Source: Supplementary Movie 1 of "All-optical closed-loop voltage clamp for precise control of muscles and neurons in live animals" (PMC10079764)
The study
The authors combine a fluorescent voltage indicator (QuasAr2) with a two-way light-driven actuator (BiPOLES) to read and steer membrane voltage in C. elegans muscles and neurons, and in rat hippocampal neurons. BiPOLES is a tandem protein joining GtACR2, a hyperpolarizing anion channel activated by blue light (about 470 nm), to Chrimson, a depolarizing cation channel activated by orange light (about 590 nm).

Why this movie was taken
It is a behavioural test of BiPOLES. One C. elegans expresses BiPOLES in its cholinergic motor neurons, which drive body-wall muscle (probably strain ZX2586, unc-17 promoter; the strain is not stated for the movie). The animal is on solid substrate while the light is ramped from 400 to 600 nm. Single greyscale panel; no fluorescent signal is shown. The strip below, labelled 400 nm (left) and 600 nm (right), presumably shows the current wavelength. Text and arrows are added by the authors. Playback is labelled 2x speed; no clock or scale bar is visible in the frames supplied.

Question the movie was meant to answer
Do the animal's movement and body posture change as the wavelength is swept, and if so, how and at which wavelengths?

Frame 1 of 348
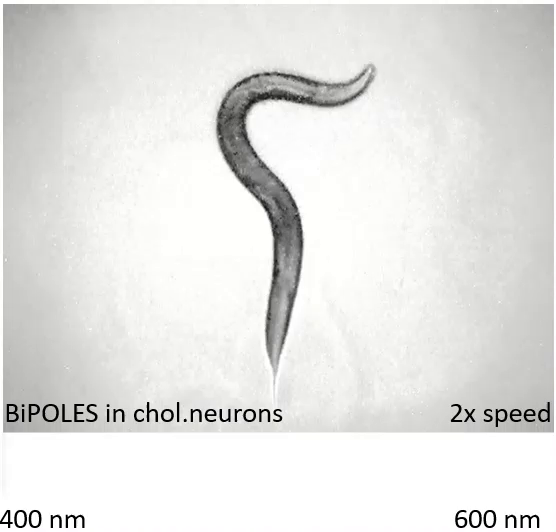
The worm is a hydraulic tube worked by longitudinal body-wall muscles pulling against a pressurised cuticle. Cholinergic motor neurons release acetylcholine onto muscle on one side and also excite GABAergic neurons that relax the opposite side. From other work, this cross-inhibition, together with proprioceptive coupling along the nerve cord, produces the travelling dorsoventral bends of crawling.

Here the cholinergic neurons carry BiPOLES, so light should set their voltage directly. GtACR2 should silence them at shorter wavelengths, removing excitatory drive and letting muscle relax and the body lengthen. Chrimson should depolarize them at longer wavelengths, driving muscle on both sides to contract and shorten the body. The sweep asks where one effect gives way to the other. Muscle is therefore the readout, and neuronal voltage is only inferred.

For now the motor circuit appears to be under its own control: the wavelength strip is empty, so the sweep has probably not begun. The body holds a deep anterior bend followed by a shallower opposite one, ending in a fairly straight, whip-like tail, as expected if dorsal and ventral muscles contract alternately along its length. The animal looks neither slack nor uniformly shortened, but one frame cannot show whether it is crawling. This posture is the baseline for length and bending.

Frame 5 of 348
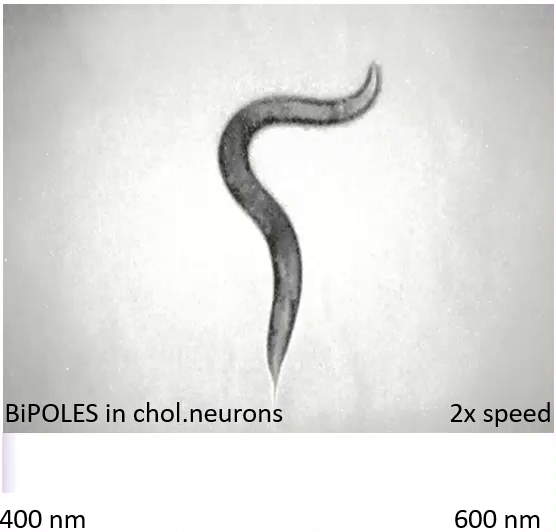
The motor circuit is still generating its rhythm: the worm passes bends from head to tail as in forward crawling. The deep anterior bend now lies farther back along the body, with a longer stretch of animal ahead of it, while the head curls more sharply to start the next bend. Cholinergic neurons must still be exciting alternate sides in sequence, because slack or co-contracted muscle would not shift its curvature this way. The worm's net progress is uncertain, since bends and tail both shift rearward in view, possibly because the stage is tracking it.

The sweep has just begun, at the violet end near 400 nm. GtACR2 is probably only partly activated there, and body length shows no clear change, so silencing is not yet evident. Violet light can also spur locomotion through the LITE-1 photoreceptor, as known from other work, so this movement cannot be credited to BiPOLES.

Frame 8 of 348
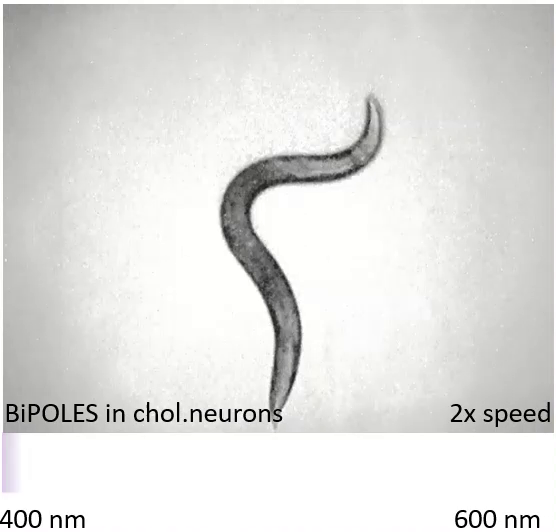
The motor circuit is still driving forward crawling, with no sign yet that GtACR2 has silenced it. Both main body bends have moved back together and kept their spacing, while the head and tail have shifted only about half as far, so the worm is threading itself forward through its bends. This supports the earlier suspicion that the stage is tracking: if the bends are roughly fixed on the substrate, the animal has advanced head-first.

More of the anterior body now lies ahead of the deep bend, and the neck bend behind the head has lengthened. Head and neck muscle is therefore probably still adding curvature at the front as the older bends pass toward the tail, which requires sequential, one-sided cholinergic drive.

The light has moved only a few nanometres from 400 nm, where GtACR2 is probably weakly driven. The body neither slackens nor lengthens clearly, though the caption partly hides the tail. Ordinary crawling, perhaps with some violet-light avoidance, explains the movement.

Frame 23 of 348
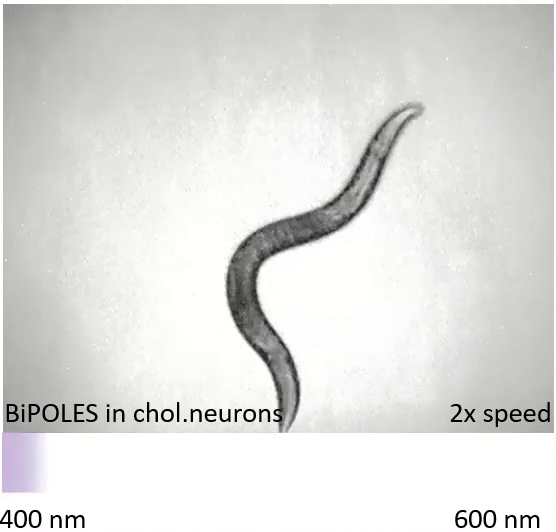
The motor circuit keeps crawling forward and has now switched sides at the front. The head uncurls from its tight bend and its tip turns the opposite way, so head and neck motor neurons are probably handing excitation to the opposing muscles to begin a new bend. The older bends travel tailward: the darkest part of the gut, which lay at the deep bend, now lies partly ahead of it. Because gut is a landmark within the body, this confirms a true travelling wave whatever the stage does.

The neck bend has become much shallower as it moves back, while the deep bend largely persists. Weakened cholinergic drive could flatten it, but so could the normal side-to-side alternation, and the worm's active head turn favours the latter. At roughly 400-415 nm, GtACR2 may be partly open, yet muscle shows no general slackening: the tail tip is out of view, but the head, pharynx and gut keep their spacing along the body to within 1-2%, so the worm has not yet lengthened.

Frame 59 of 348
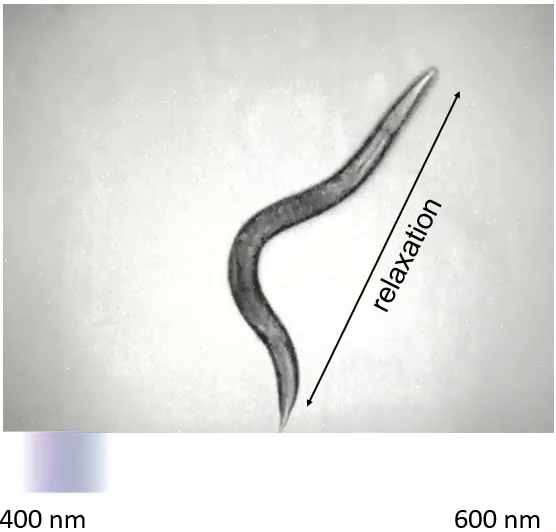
The motor circuit stops producing its crawling wave, as expected if GtACR2 is now silencing the cholinergic neurons. The worm uncurls its head until it lies in line with the neck by about frame 29, when the strip reads only about 410 nm, then holds almost the same posture as the light moves to about 425 nm. The head starts no new bend and the deep mid-body bend stops travelling tailward. Chloride flow through GtACR2 probably holds the neurons below the level needed for acetylcholine release, so muscle loses its alternating drive.

The body-wall muscle also relaxes, as the authors label. The head, pharynx and gut spread apart along the body just as the wave stops, and once the tail returns to view the worm is about 4% longer than while crawling. Other work found about 3% lengthening at 480 nm in worms with BiPOLES in these neurons, but none at 400 nm (PMC8313717), so an effect this close to violet is early.

The deep bend nevertheless persists, which passive elasticity should tend to straighten; the substrate may hold it, or some muscle tone may remain. A late shift carries worm and substrate together and is stage movement. A spontaneous pause is possible, but violet-light avoidance should promote movement.

The neck flattening I attributed to normal alternation may instead have been early loss of drive.

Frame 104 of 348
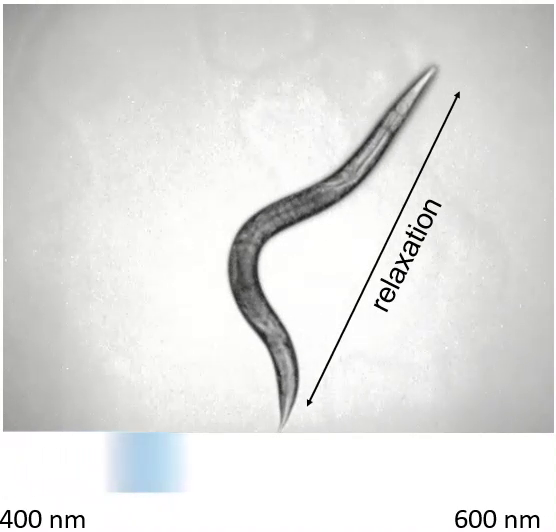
The cholinergic motor neurons are probably held silent throughout this interval, as the worm stays motionless while the light moves from roughly 425 to 450 nm, closer to GtACR2's peak. The head starts no new bend, and the mid-body and tail bends neither travel nor flatten. This sustained arrest under blue light, which normally promotes escape through LITE-1, makes a spontaneous pause less likely, though without a control animal it cannot be excluded.

The body also shows no measurable further lengthening as GtACR2 should be driven harder. Silencing was perhaps already sufficient at about 425 nm: once acetylcholine release is blocked, extra chloride conductance can relax muscle no further. Chrimson absorbs some blue light, but no contraction appears, consistent with the chloride conductance outweighing its depolarizing current. The gut and pharynx look crisper, but this is probably focus or compression rather than physiology.

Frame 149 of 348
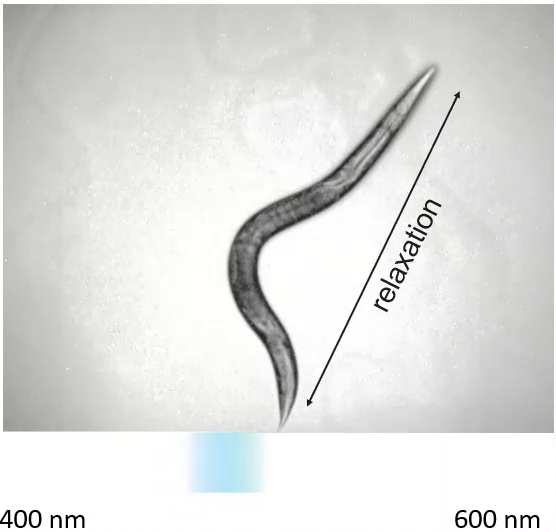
The cholinergic motor neurons probably stay silenced as the light moves from about 450 to 480 nm, crossing GtACR2's peak near 470 nm. The worm does not visibly change: the head starts no bend, the mid-body and tail bends stay where they are, and the body neither lengthens nor shortens. This supports the earlier idea that the effect on muscle had already saturated at shorter wavelengths.

The light is now leaving GtACR2's optimum while Chrimson's absorption rises, yet neither contraction nor crawling appears. Chloride conductance therefore probably still outweighs Chrimson's cation current, holding the neurons below the level for transmitter release. The GABAergic neurons should also lack their cholinergic excitation, so any relaxation is more likely passive than driven by GABA. The persistent bend fits slack muscle held by the substrate, but some residual muscle tone cannot be ruled out.

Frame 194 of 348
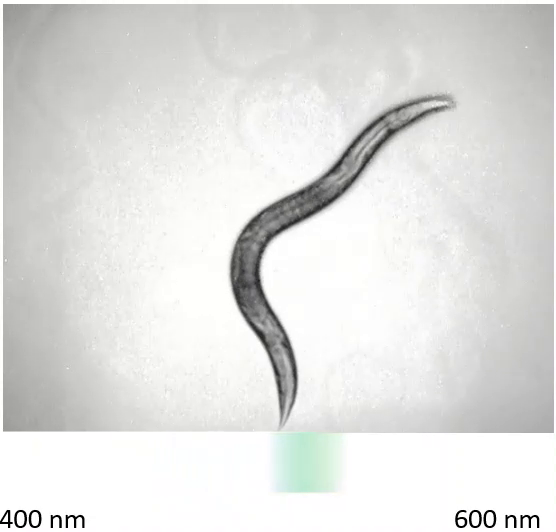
The motor circuit is regaining its drive, beginning at the head, probably because GtACR2 conductance is falling while Chrimson's depolarizing current rises. The worm stays arrested until about 500 nm, well after the authors' relaxation label fades. The head then swings toward the inner side of the mid-body bend, while the opposite bend in the neck behind it eases slightly.

Head muscles must now be pulling unequally on their two sides, whereas strong depolarization of all cholinergic neurons should contract both sides and shorten the body. The worm is at most 1-2% shorter than during the arrest. The neurons are therefore probably near a crossover voltage at which the animal's own head circuit can pattern them again, although uneven Chrimson drive could also bend the head. In other work the length effect of BiPOLES in these neurons reversed between 480 and 520 nm (PMC8313717), which fits this timing.

The mid-body bend shifts only slightly and the tail remains in place, so a travelling crawling wave has not yet returned. The head may recover first because its motor neurons are more excitable or express BiPOLES differently. The return of movement as blue activation wanes strengthens the case that the arrest was light-driven rather than a spontaneous pause.

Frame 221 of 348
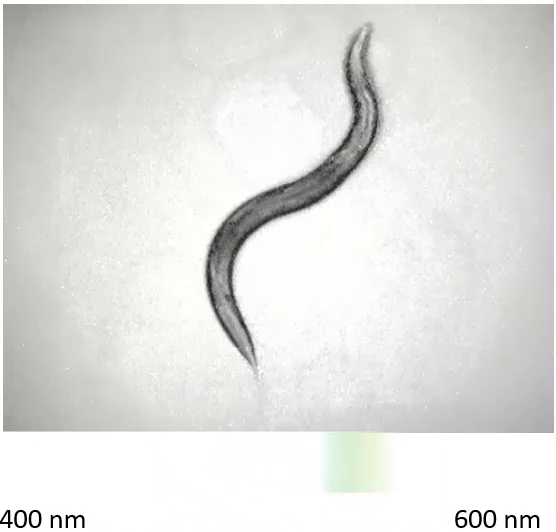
The motor circuit has recovered a full travelling crawling wave, so the cholinergic neurons can again excite dorsal and ventral muscle in alternation, now under about 510-530 nm light. Head and neck muscles reverse first: the head finishes its swing, then its tip turns sharply the opposite way while the tail stays nearly still. The body follows. The mid-body bend moves out of the dark gut toward the tail, the old tail bend disappears, the new neck bend travels back, and the head starts another turn. The worm's tail advances, leaving a faint track, which confirms forward progress. Uneven image updating makes the wave's speed unreadable.

Such ordered reversals make uneven Chrimson drive, suggested earlier for the head swing, less likely. GtACR2 and Chrimson currents probably roughly balance here, leaving the neurons responsive to their own circuit inputs. Muscle tone returns with the wave: by the end of the interval the worm has lost the extra length it gained during the arrest, about 4%, and is back near its starting length. That is recovery from relaxation, not yet contraction beyond the crawling baseline.

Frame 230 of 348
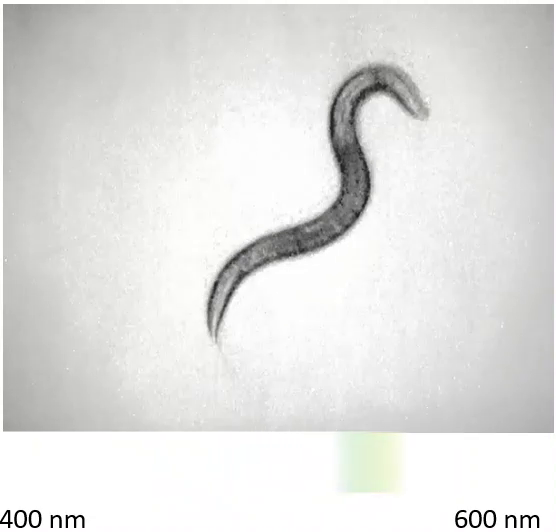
The motor circuit continues its forward crawling wave under roughly 530-535 nm light, and the head and neck muscles now curl the front of the worm into a deep hook. The head turns first, opposite to the neck bend behind it; curvature then extends into the neck as the hook deepens. The older bends travel tailward: the former neck bend moves back into the front of the dark gut, while the mid-body bend passes behind the gut into the tail. Because they shift against this internal landmark, stage movement alone cannot explain the change.

Cholinergic drive must therefore still alternate between sides, with GtACR2 no longer dominating. Yet muscle tone seems to be rising on both sides at once: measured along its curves the worm is now about 4% shorter than when it first crawled and about 8% shorter than during the arrest, and it is slightly thicker. Chrimson's rising current probably adds this shared tone beneath the alternating drive, since ordinary crawling should not shorten the body. It may also exaggerate the hook, but a normal steering turn would look similar.

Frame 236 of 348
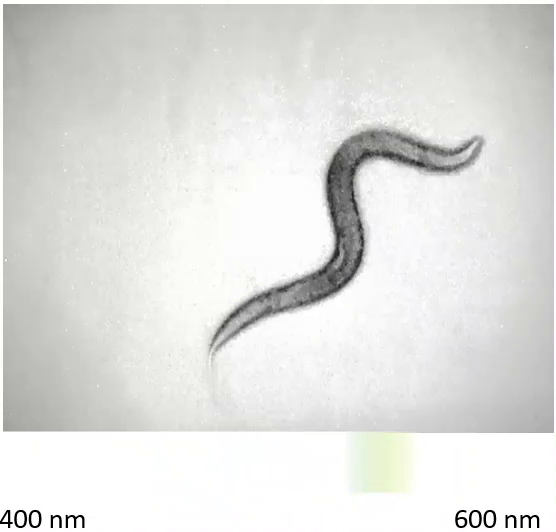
The motor circuit keeps propagating its forward crawling wave, and the head muscles switch sides as the light reaches roughly 540 nm. The worm first carries its deep hook back into the neck with the head still pointing the same way; the head then swings outward and its tip curls oppositely. The hook opens to a broader bend at the front of the dark gut. A pale internal mark, perhaps gonad or vulva, passes into the mid-body bend from behind, and the tail advances relative to the bends, so the animal is threading forward through them.

Cholinergic drive must still be handed between dorsal and ventral muscle in sequence, so Chrimson's current is too weak to override the circuit. Because the hook relaxes and travels like any other bend, the Chrimson-exaggerated turn I raised earlier now looks less likely than ordinary steering. The worm shortens no further in this interval but keeps its reduced length, about 4% below the start, so any added tone on both sides is holding steady and does not impede crawling.

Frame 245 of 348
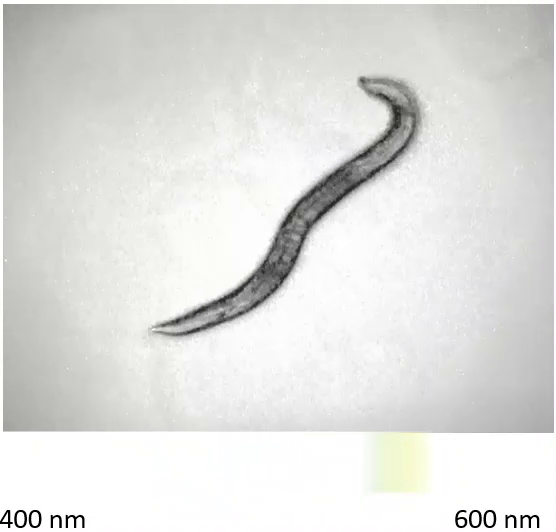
The motor circuit still sends a wave tailward as the light reaches about 545 nm, but the bends behind the neck are losing depth. The head extends the turn it had just begun into a hook, curvature following into the neck, so head and neck muscles still pull mainly on one side. The opposite bend at the front of the dark gut moves back along the gut and opens into a shallow curve, and the bend behind it flattens too.

Two explanations remain open. Ordinary steering can leave a strong head bend ahead of weaker body bends. Alternatively, Chrimson's rising current may be exciting dorsal- and ventral-projecting neurons together, evening out the pull on the two sides and straightening the trunk. GtACR2-driven slackening is unlikely this far from its peak, and the body argues against it: the worm is about 9% shorter than during the blue arrest and thicker. This favours added tone on both sides, although the length changes little within this interval and the rhythm still runs. Depolarization overriding the rhythm is therefore not yet demonstrated.

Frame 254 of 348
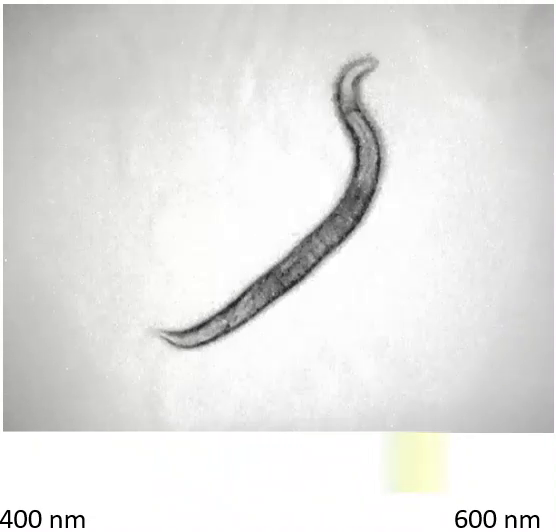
The motor circuit still alternates, at least at the front, so Chrimson has not yet overridden the rhythm under roughly 545-550 nm light. The head and neck muscles switch sides: the hook opens, the head swings outward, and then its tip curls the opposite way. The former hook travels back as a broader bend into the front of the dark gut. The tail curls and moves off its faint track, so the worm keeps crawling forward.

The shallow, opposite bend behind the hook does not travel at depth but flattens, leaving the trunk nearly straight from the mid-gut almost to the tail. Partial co-excitation of dorsal and ventral muscle by Chrimson could produce this, and the worm's length supports some shared tone: even in this straight posture it is about 5% shorter than at the start and nearly a tenth shorter than during the blue arrest. However, there is little further shortening here, and the ordered head reversal and travelling bend leave a weak bend fading after ordinary steering possible. The trunk motor neurons might still lose alternation before the head does; sustained straightness with more shortening would support that.

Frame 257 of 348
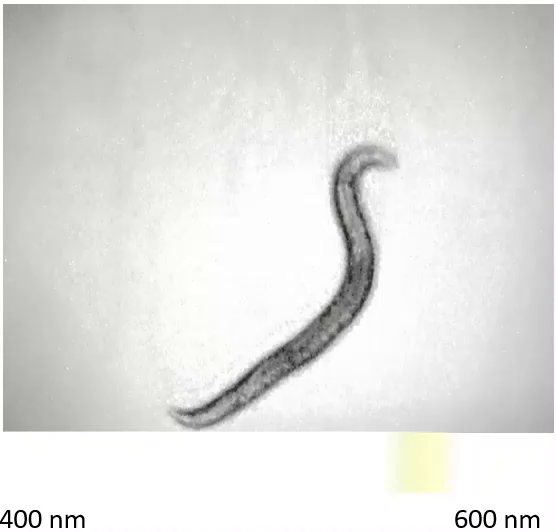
The motor circuit is still handing excitation backward along the body, so Chrimson has not yet overridden the rhythm at roughly 550 nm. Head and neck muscles keep pulling on the side they had just switched to, and the worm's small head turn deepens into a hook extending into the neck. The opposite bend, formerly at the front of the dark gut, travels back into it without obvious loss of depth. The whole animal also jumps in view, probably from stage recentring, but the bend's progress against the gut is independent of that.

The arrival of this bend in the trunk weakens my suggestion that trunk neurons were losing alternation before the head. The body behind it stays nearly straight with a curled tail, perhaps simply because the wave has not yet reached it. Length and girth do not change in this short interval, but the worm remains about 5% shorter and somewhat thicker than at the start. Chrimson's depolarizing current is therefore probably raising muscle tone on both sides while leaving the alternating rhythm on top of it.

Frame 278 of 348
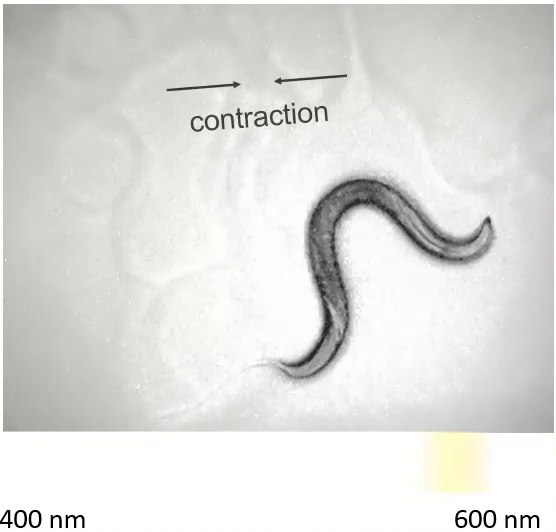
The motor circuit still drives a forward crawling wave as the light moves from roughly 550 to 565 nm, so Chrimson has not stopped alternation. The worm first deepens its head hook while creeping forward, then swings its head outward and curls the tip to the opposite side. The hook moves back into the dark gut as a deep bend, and the bend previously in the gut reaches the posterior body, where the trunk had been nearly straight. That rules out the lasting loss of trunk alternation I considered earlier.

The rhythm has slowed, however: the head stays turned to one side for about 25 frames before switching, against about 15 for its earlier turns. The tail also stays curled to the same side throughout. The authors now label this contraction, and the body agrees. Along its curves the worm is about 6% shorter than at the start and visibly thicker, as a body of constant volume should be when both sides contract. Chrimson drive is probably adding sustained excitation on both sides and slowing the handover between them, though a deliberate deep turn could also delay the head. Other work reports shortening of up to 10% at 560-600 nm in such worms (PMC8313717).

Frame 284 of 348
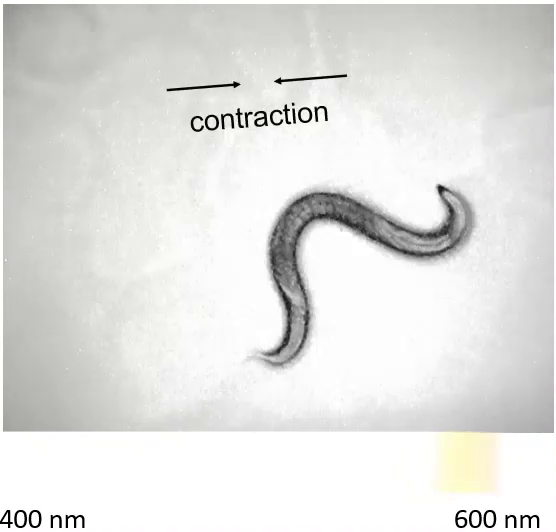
The motor circuit keeps handing excitation tailward under roughly 565-570 nm light, so one-sided bending continues in sequence on top of the contraction the authors label. Head and neck muscles go on pulling on the side they had just switched to: the head's small upturn grows steadily into a hook, with its curvature spreading into the neck. The deep bend slides back along the dark gut, leaving more gut ahead of it and closing on the pale internal mark behind, while the posterior bend moves into the tail, which curls more strongly. The worm is therefore still threading forward through its bends.

Its length along the curves is now about 7-8% below the starting value, and its girth stays raised. At roughly constant volume this is what contraction of dorsal and ventral muscle together should produce, so Chrimson is probably exciting both sides. It does so without abolishing dorsoventral alternation, perhaps because GABAergic cross-inhibition still lets one side relax relative to the other. An ordinary head turn alone would explain the hook, but not the shorter body.

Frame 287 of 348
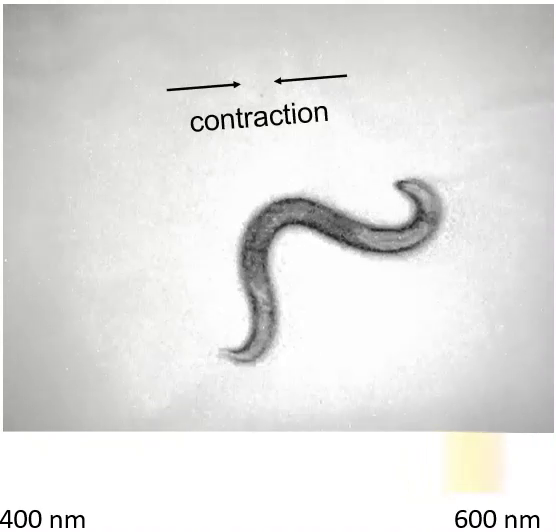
The motor circuit is still driving forward crawling under roughly 570 nm light, with Chrimson nearing its peak. Head and neck muscles keep pulling on the same side: the hook deepens and the head tip turns back over the neck. The whole worm is displaced in view, probably by stage recentring, but its spacing also changes in a way that recentring cannot explain. The front of the dark gut and the pale internal mark both move slightly headward relative to the deep mid-body bend, so the animal is threading a short distance through bends that otherwise keep their shape.

Continued one-sided bending and progress argue that cholinergic drive is still patterned rather than uniformly excitatory. The body nevertheless stays contracted, roughly 8% shorter than at the start and thicker, as the authors' label says, so patterned drive is riding on a raised tone of both sides. The tighter hook could reflect Chrimson-enhanced excitability, but the earlier 540-560 nm hooks opened and travelled normally. Failure of this one to open would better support an effect of depolarization on the rhythm itself.

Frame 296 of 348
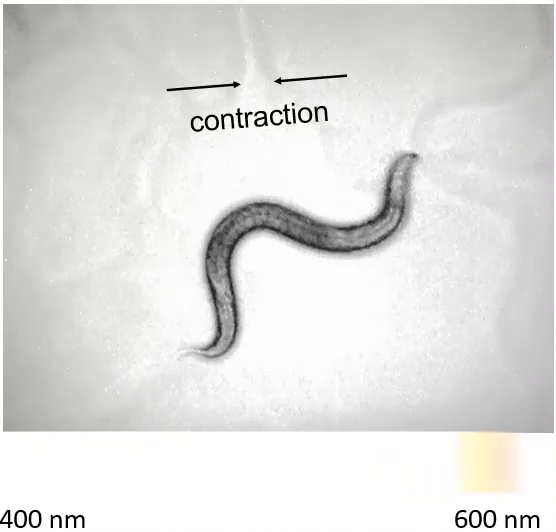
The motor circuit still alternates dorsal and ventral drive at the front under roughly 570-575 nm light, approaching Chrimson's peak. The worm opens its deep hook: the head first uncurls and swings outward, then its tip turns the opposite way. Head and neck muscles have therefore probably handed contraction to the other side, as in the earlier reversals. The former hook remains as a broader neck bend, and the front of the dark gut now lies closer to its apex. The pale internal mark has moved toward the mid-body bend, so the animal is still threading forward, but less than in earlier cycles: the gut advances by only a few percent of body length, and the tail has nearly stopped.

This hook's release counts against my suggestion that Chrimson was locking one side in contraction at the head. The body stays about 8% shorter and thicker than at the start, so both sides remain contracted while alternation continues on top. Thrust is probably falling because a stiffened trunk can no longer pass deep bends to the tail; an approaching spontaneous pause would look similar.

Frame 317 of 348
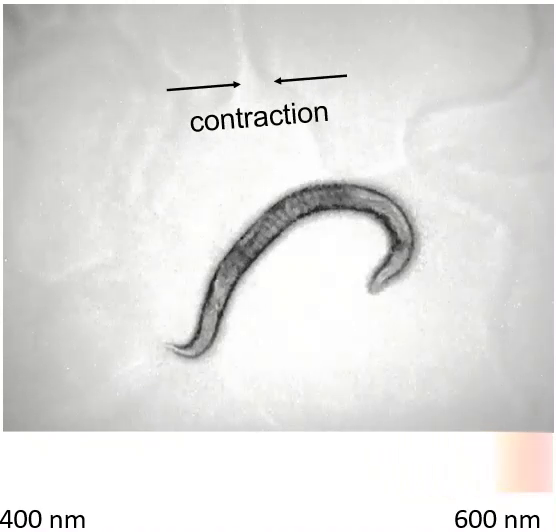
The motor circuit stops passing alternating bends cleanly tailward as the light moves from about 575 to 590 nm, toward Chrimson's peak. Head and neck muscles first turn the head to the opposite side and deepen it into a hook. The bend behind it does not travel back along the dark gut at depth but flattens away. Late in the interval the mid-body bend opens too, leaving one long arc from head to mid-body while the tail stays nearly in place, still curled to the side it has held since about 550 nm. Until that late sweep the gut moves forward by less than 1% of body length per image update.

Chrimson is probably now depolarizing the cholinergic neurons enough to disrupt dorsoventral alternation behind the head. The worm remains about 8% shorter and clearly thicker than at the start, so both sides are contracted and the trunk is presumably stiffer. But the arc is one-sided, and a deep spontaneous turn could also produce it. A failure to resume the wave would favour depolarization.

